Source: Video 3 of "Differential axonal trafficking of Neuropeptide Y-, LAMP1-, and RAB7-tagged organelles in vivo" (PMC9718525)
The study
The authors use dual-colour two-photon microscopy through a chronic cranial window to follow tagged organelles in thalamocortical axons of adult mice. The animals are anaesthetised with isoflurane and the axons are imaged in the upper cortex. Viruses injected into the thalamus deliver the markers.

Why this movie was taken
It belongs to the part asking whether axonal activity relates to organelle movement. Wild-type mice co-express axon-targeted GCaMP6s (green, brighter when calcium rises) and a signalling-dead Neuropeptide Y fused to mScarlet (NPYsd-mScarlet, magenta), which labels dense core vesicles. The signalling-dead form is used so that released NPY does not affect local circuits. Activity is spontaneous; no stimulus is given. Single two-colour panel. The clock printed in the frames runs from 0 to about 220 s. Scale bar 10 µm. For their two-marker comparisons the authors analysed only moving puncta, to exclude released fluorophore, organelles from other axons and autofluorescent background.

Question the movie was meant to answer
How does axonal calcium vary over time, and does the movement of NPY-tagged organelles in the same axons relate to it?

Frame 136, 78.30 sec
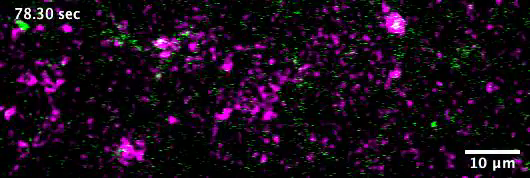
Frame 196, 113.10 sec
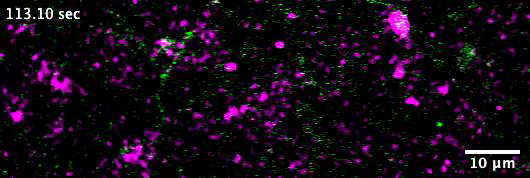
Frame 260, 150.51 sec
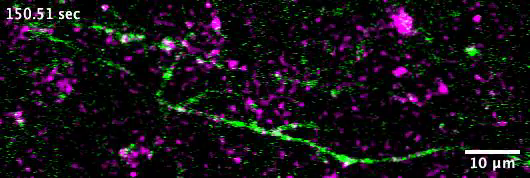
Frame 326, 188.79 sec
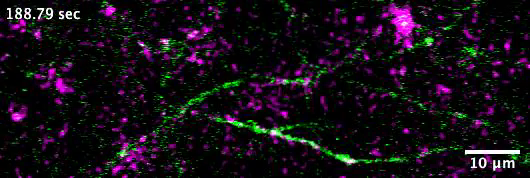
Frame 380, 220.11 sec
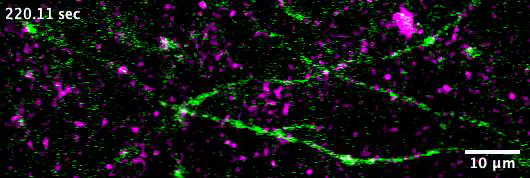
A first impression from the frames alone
The node-side end of the arching axon may brighten about 40 s before the rest, around or before the bend swelling. Seen in the close-ups: a short GCaMP6s streak is absent at 107-113 s, present at 119 s, and still there at 125, 131, 144, 150 and 163 s. It lies where the lower end of the arch appears at 170 s. This revises the summary, which put the bend swelling first and the arch at 161-172 s. Inference: calcium may rise in a restricted segment, then later along the whole process. Two separated sites would then have started within seconds of each other, suggesting a shared trigger or local hot spots instead of one invading spike train. The streak could instead be a different short branch.

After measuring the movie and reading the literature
A short axon-like stretch flickers before its neighbours
In one film of a living mouse brain, one 3–4 micrometre stretch lying along the path of a nerve fibre brightened with a calcium signal from about 47–59 s and flared repeatedly while the rest of that path stayed dark until about 165 s, but the film cannot show that the stretch belongs to that fibre, and a small position shift speaks against it.

Two tests that the claim needs cannot be run: there is no depth stack, and no calcium-independent fill that would prove the streak and the arch are one axon. A check that could have shown the arch was in focus while dark, a moving vesicle, was found on the branched axon but not on the arch. What follows concerns one streak in one movie.

The streak is real. After duplicate frames are removed and drift is corrected, a 3-4 µm stretch at the node end of the later arch brightens from 47-59 s, peaks around 59-73 s, and flares again near 104, 118 and 143-157 s. The reported start at 119 s is a later flare, and the reported absence at 107-113 s is a trough. Of 14 arch segments, 2 (both in the streak) rise strongly this early, and 0 of 9 on the branched axon do. Most of the arch stays at background until about 160 s, with weak distal signals, and reaches half-level at 164-171 s. The streak precedes the bend swelling (119-121 s) by 60-70 s, so a shared trigger is not supported.

Focus is the first danger. The plane drifts, and breathing frames jump ahead of the drift. In frames matched by their magenta background, the streak rises from 7.9 (9 frames) to 36.0 (8 frames), and the arch from 0.7 (15 frames) to 54.6 (17 frames). Real brightening in time is therefore likely, though the matching comes from the same movie and the streak also correlates with motion measures.

Identity is the second danger, and here new measurements count against the first reader. The streak sits on the arch line at 56-84 s, but 0.8-1.1 px (about 0.15-0.2 µm) to one side at 84-160 s, returning when the arch lights. It does not track the arch beforehand and follows the branched axon better (r 0.50, non-breathing frames). It is 1 of 12 spots that brightened in the same window. A different short neurite is the single likeliest reading (45%); a truly local rise in the arch axon is about 25%. The mechanism is untested.

The source paper averages each stretch into one trace; Figs 6 and 7 and their supplements show no segment timing. The nearest opened paper, PMC12488484, already reports bouton-restricted events in corticostriatal axons but uniform activity in thalamostriatal ones. What might be new is one unproven thalamocortical case.

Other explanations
1. Different short neurite (side branch of the branched axon, or crossing bouton), 45%. For: the significant offset at 84-160 s; r 0.50 with the branched axon in non-breathing frames, although arch r is 0.29 there and shared motion could contribute; bulb-and-tail shape. Against: offset near 0 at 56-84 s; no separable second object after the arch lights; the streak flares 60-70 s before the branched axon.
2. Arch axon, truly local calcium, 25%. For: overlay, similar slope, r 0.60 with the arch after 168 s (branch is 0.54, so not specific). Against: points under rival 1.
3. Arch axon active throughout, shaft below display threshold, 15%. For: boutons are brighter than shafts; black level is clipped. Against: the streak is at about a third of its late level while the rest of the arch is about 2% or less of its own. Untested for GCaMP6s nonlinearity.
4. Focus drift or breathing as main cause, 15%. For: first-to-last magenta similarity is 0.38 and breathing frames jump ahead of the drift; correlations with motion measures. Against: plane matching. The clock comes from the same movie and is not a true depth.
5. Magenta bleed or vesicle: unlikely; magenta at the streak 3-22.
Shared trigger with the bend swelling: not supported; the 118 s flare is one of several.

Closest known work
Nearest, opened: PMC12488484. In vivo GCaMP6s in striatum: about 35% of calcium peaks were unique to one bouton of a same-axon pair, and about 35% were independent of shaft activity, in M1 corticostriatal axons early in learning. Same: bouton-scale events without shaft activity. Differs: awake, task-driven, cortical axons; its thalamostriatal axons did NOT show same-axon heterogeneity. Left as new: at most one unproven thalamocortical example under isoflurane.
PMC6664352 (opened): review; boutons give larger signals than shafts, more than 10-fold variation between boutons (rival 3).
PMC7318612 (opened): axial shifts of a few µm cause false synaptic signals (rival 4).
PMC9718525 (source, opened): per-stretch bouts only.
Not opened: PMC6335263, PMC5792425.

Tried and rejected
- Onset at 119 s and absence at 107-113 s: rejected; earlier flares from 47-59 s.
- Streak as an exact overlay of the arch: not upheld at 84-160 s (offset 0.8-1.1 px, intervals exclude 0).
- Streak-branch correlation as a breathing effect: not removed by dropping breathing frames (0.50 of 19 frames).
- Streak as unique hot spot: no. It is 1 of 12 spots that brightened at 56-84 s; 5 of 12 overlap later-lit structures by more than half (field fraction 11%), some of them always visible.
- Focus drift as sole cause: disfavoured by plane matching, not excluded.
- Hidden early activity along the arch: r 0.15, null 5-95% -0.57 to 0.66; little power.
- Moving magenta punctum as a focus check: found on the branched axon at about 70-82 s (score 221 against 88 or less off-axis), 40-50 s before it lit; NOT found on the arch (95 against up to 108 off-axis).
- Video 4: bundles unresolved.

